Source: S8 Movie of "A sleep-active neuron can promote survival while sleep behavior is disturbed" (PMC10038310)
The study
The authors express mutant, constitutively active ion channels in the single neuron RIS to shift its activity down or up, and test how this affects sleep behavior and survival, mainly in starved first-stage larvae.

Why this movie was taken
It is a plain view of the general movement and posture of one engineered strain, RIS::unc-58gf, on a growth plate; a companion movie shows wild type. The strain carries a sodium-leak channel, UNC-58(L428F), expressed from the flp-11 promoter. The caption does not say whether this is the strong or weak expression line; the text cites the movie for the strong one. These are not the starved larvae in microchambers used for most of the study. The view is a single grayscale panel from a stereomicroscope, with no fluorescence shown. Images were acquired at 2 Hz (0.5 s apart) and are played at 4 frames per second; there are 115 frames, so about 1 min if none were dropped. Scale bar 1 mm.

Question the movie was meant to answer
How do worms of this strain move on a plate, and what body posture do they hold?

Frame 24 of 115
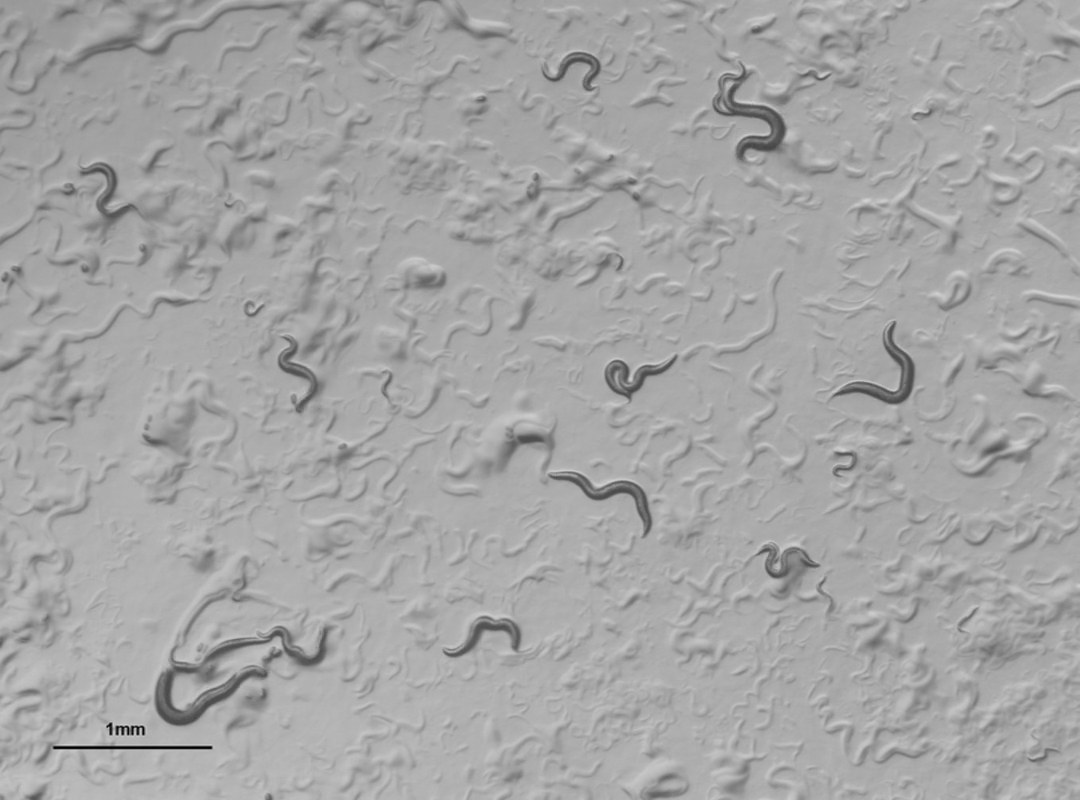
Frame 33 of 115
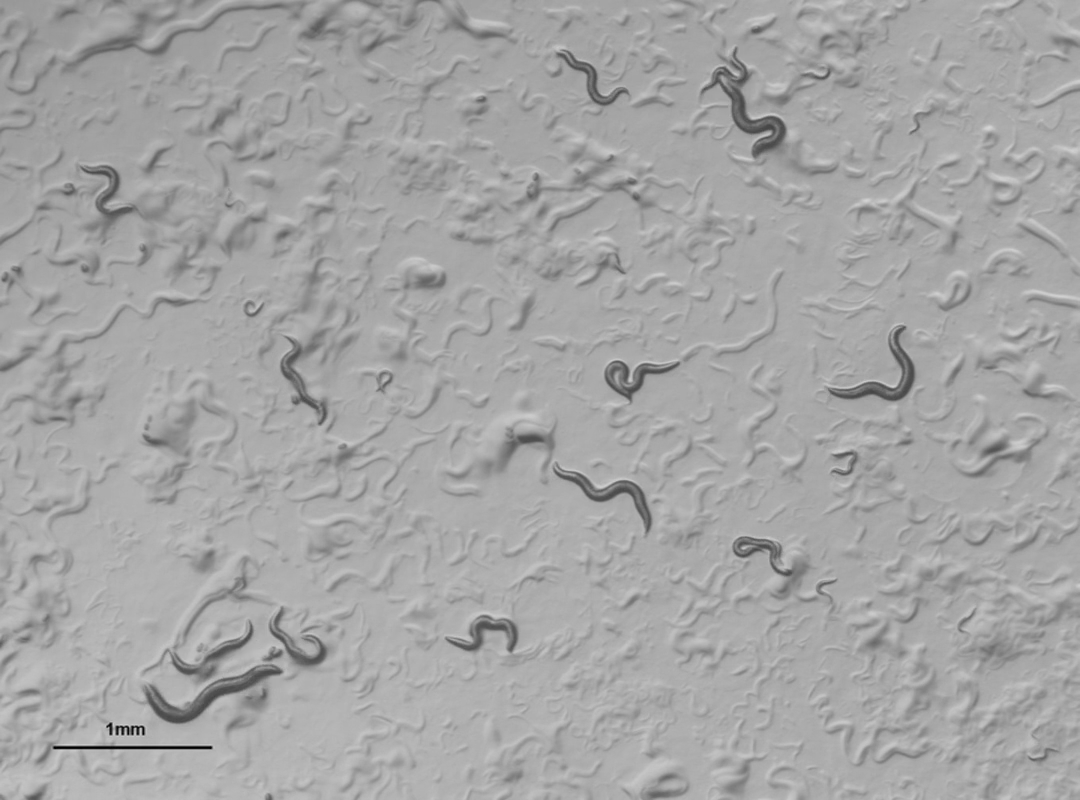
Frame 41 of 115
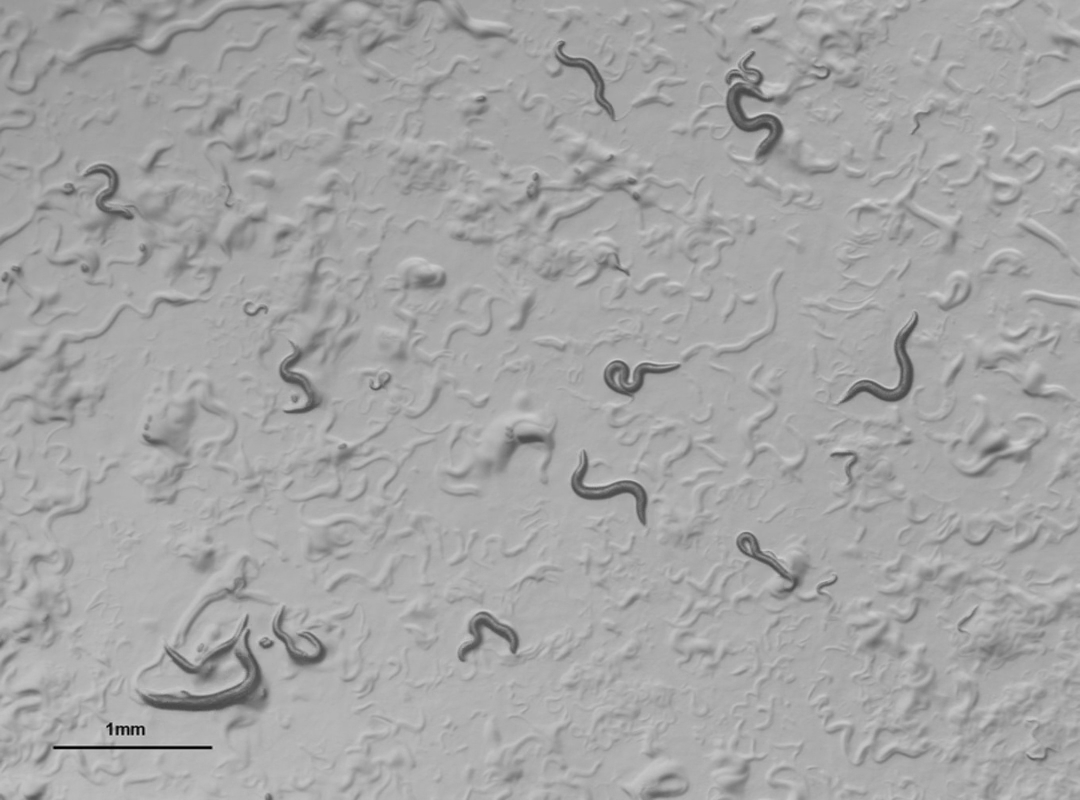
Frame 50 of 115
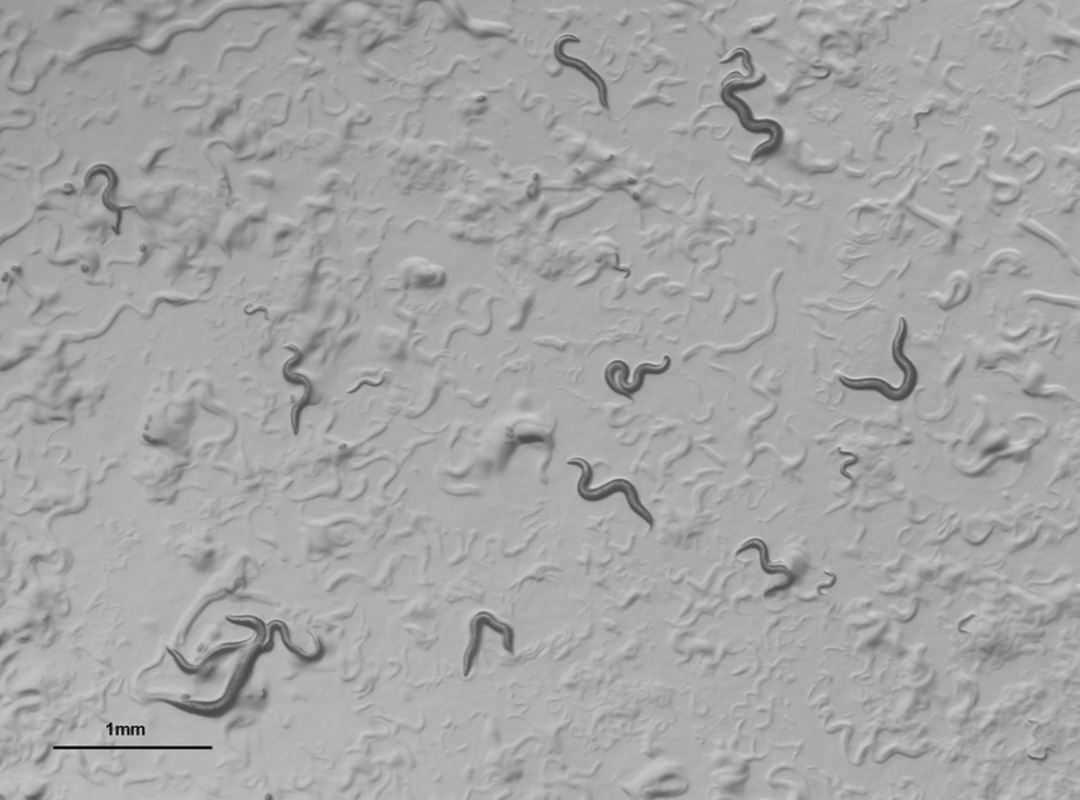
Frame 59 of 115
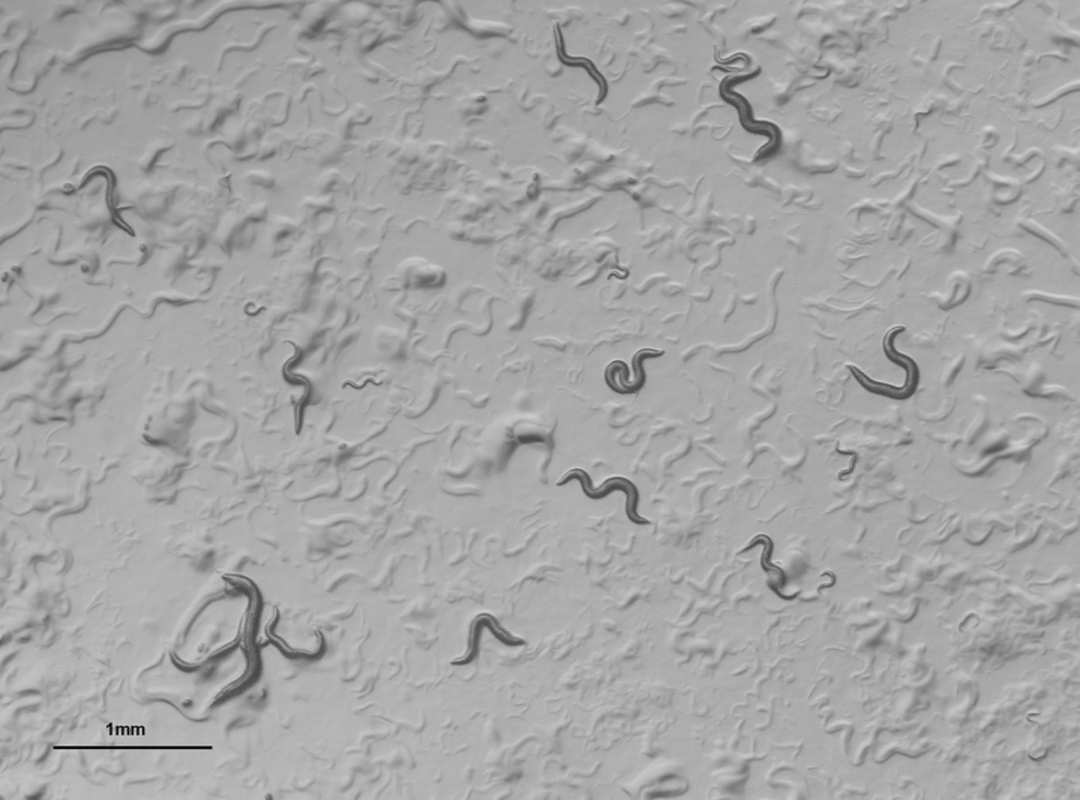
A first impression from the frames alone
One end swings slowly and repeatedly between two bent states while the rest of the body stays anchored. Seen: the U-shaped worm's free end is raised near frames 24-50, curled back near 59, raised at 62-64, curled at 69-75, raised at 79-85, curled at 92-98 and raised at 105-115. The S-shaped worm's free end points sideways at about 41-43, 69-75 and 92-95, and along the body axis at 49-62 and 79-85. The remaining body barely shifts. Each return takes roughly 6-15 s, much longer than a usual crawling bend cycle (established knowledge). Inference: the head oscillator, if the free end is the head, may be slowed and uncoupled from the body wave, or a slow command state may alternate. Ordinary dwelling with foraging swings could look similar.

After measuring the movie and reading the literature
Head bends fade by mid-body in stuck worms
In seven worms carrying a leaky sodium channel meant for one sleep neuron, the head kept bending but its bends faded out by about mid-body, and in four of them the middle or rear held a lasting kink, so they wriggled without going anywhere.

Two limits come first. The propagation comparison rests on one clear wild-type larva: of the two wild-type tracks long enough, one showed head bends travelling back and the other did not. And no wild-type worm that stayed put was filmed, so ordinary dwelling is not excluded.

The movie shows worms that bend a great deal and travel almost nowhere. All seven that I traced ended within 0.04-0.78 body lengths/min of their start at mid-body; six wild-type worms covered 2.5-11, some on short tracks.

The first reader's swings are mostly real. The U-shaped worm's head end swings over at frames 69-75 and 92-98, and the S-shaped worm's lower end points sideways at 41-43, 69-75 and 92-95. The 'curl' at frame 59 is only a tip bend. Two or three swings per worm, 10-15 s apart, are what red noise would give, so there is no evidence for a slow clock. The U worm's tail swings too, so the rest of that body is not all anchored.

What lies underneath is a loss of bends along the body. The head tip bends every 2.0-3.0 s in six of seven worms and 4.25 s in the seventh, against 3.5 and 5.0 s in two wild types. Measured against a time-shift null, bends from the head reach a quarter of the body in seven of seven, a third in five of seven, 42% in one of seven and mid-body in none. With slow drift removed, two of seven pass some bends to mid-body; still none reaches 58%, where the clear wild-type larva has r 0.54 at a 3 s delay. Four of seven hold a standing bend in every 20 s window; three do not. In two worms a large wave does cross the body once. The failure is partial.

The source paper says these worms are uncoordinated and more curved, shows stills (S7 Fig) and plots lower head but unchanged tail speed in larvae (Fig 8). It does not, in what I read, show where bends are lost. Blocking the neck's B-type motor neurons so that head bends stop there is known (PMC5780042), so this is a new case of a known kind.

The cause is untested. Tonic RIS output could hold the body, as brief RIS activation freezes posture (PMC6736843). Or the weak ventral-cord channel expression in the paper's own S1 Fig, whose plot includes DB, VB and DVA, could act directly. Plate tracking of the channel line in the aptf-1 mutant would separate them; S2 Fig reports only its survival and quiescence.

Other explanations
1. Slowed, uncoupled head oscillator (first reader). Uncoupled from the rear: supported. Slowed: against, as tip bends recur every 2.0-3.0 s in 6 of 7 (left 4.25 s) and the 11.5 s peak is not above red noise. Likelihood 0.1.

2. Slow command state, forward and reverse alternating. For: wtL4b shows that a worm that does not simply crawl forward can also lose head-to-body correlation, so brief switches could mimic failed transmission. Against: standing bends throughout in 4 of 7 and little displacement in 7 of 7. Likelihood 0.15.

3. Ordinary dwelling with foraging. Against: a kink held for about a minute in U and S (means 112 and 93 deg), and 7 of 7 stuck while 6 of 6 wild-type tracks travelled. But no wild-type dweller was filmed, so not excluded. Likelihood 0.15.

4. Trapping by debris or furrow. Possible for S; U, mid, top and bot lie in open lawn. Likelihood 0.05.

5. Tracking artefact. Swings are visible in raw frames. Tail readings of hook (self-contact) and S (bump) are not used.

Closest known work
Nearest: PMC5780042 (opened). Blocking neck muscle or neck B-type motor neurons stops head bends passing the neck, and head and tail then bend at separate frequencies. Same: regional bending, lost coupling. Differs: acute inhibition and a tail rhythm; here a chronic leak channel, and in 4 of 7 worms a lasting standing bend. What is left as new is only that description in this strain.

PMC6736843 (opened): RIS photoactivation stops locomotion, freezes bending angles and keeps muscle tone. Differs: acute and whole-body; here the head keeps bending.

PMC6173582 (opened): depolarising AS motor neurons distorts the wave with deeper bends; inhibiting them blocks propagation. Differs: AS cells, acute.

PMC4805538 (opened): broad FLP-11 overexpression immobilises adults. Differs: quiescence.

PMC10038310: source, opened.

PMC5780044, PMC9049526: search abstracts only.

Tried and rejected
A regular 6-15 s rhythm: not above AR(1) noise (p 0.77, 0.34). A slowed head oscillator: tip bends stay at 2.0-3.0 s in 6 of 7. Only one end moving: false for U, whose tail also swings. A fixed second frequency in the tail: intervals irregular. My first propagation test scanned lags of both signs to 8 s with no null; its S value at 42% (r 0.31) came from a lag of -8 s and is withdrawn, replaced by r 0.08, p 0.76 in a check. A fixed standing bend in all worms: false, 4 of 7. The hook worm's 47 tail reversals/min: self-contact artefact. S frames 1-21 (except 8) and 25-27 dropped for midline length. A first script gave no output and was rewritten; one wild-type track was re-segmented. Searches for the same phenotype found no match.

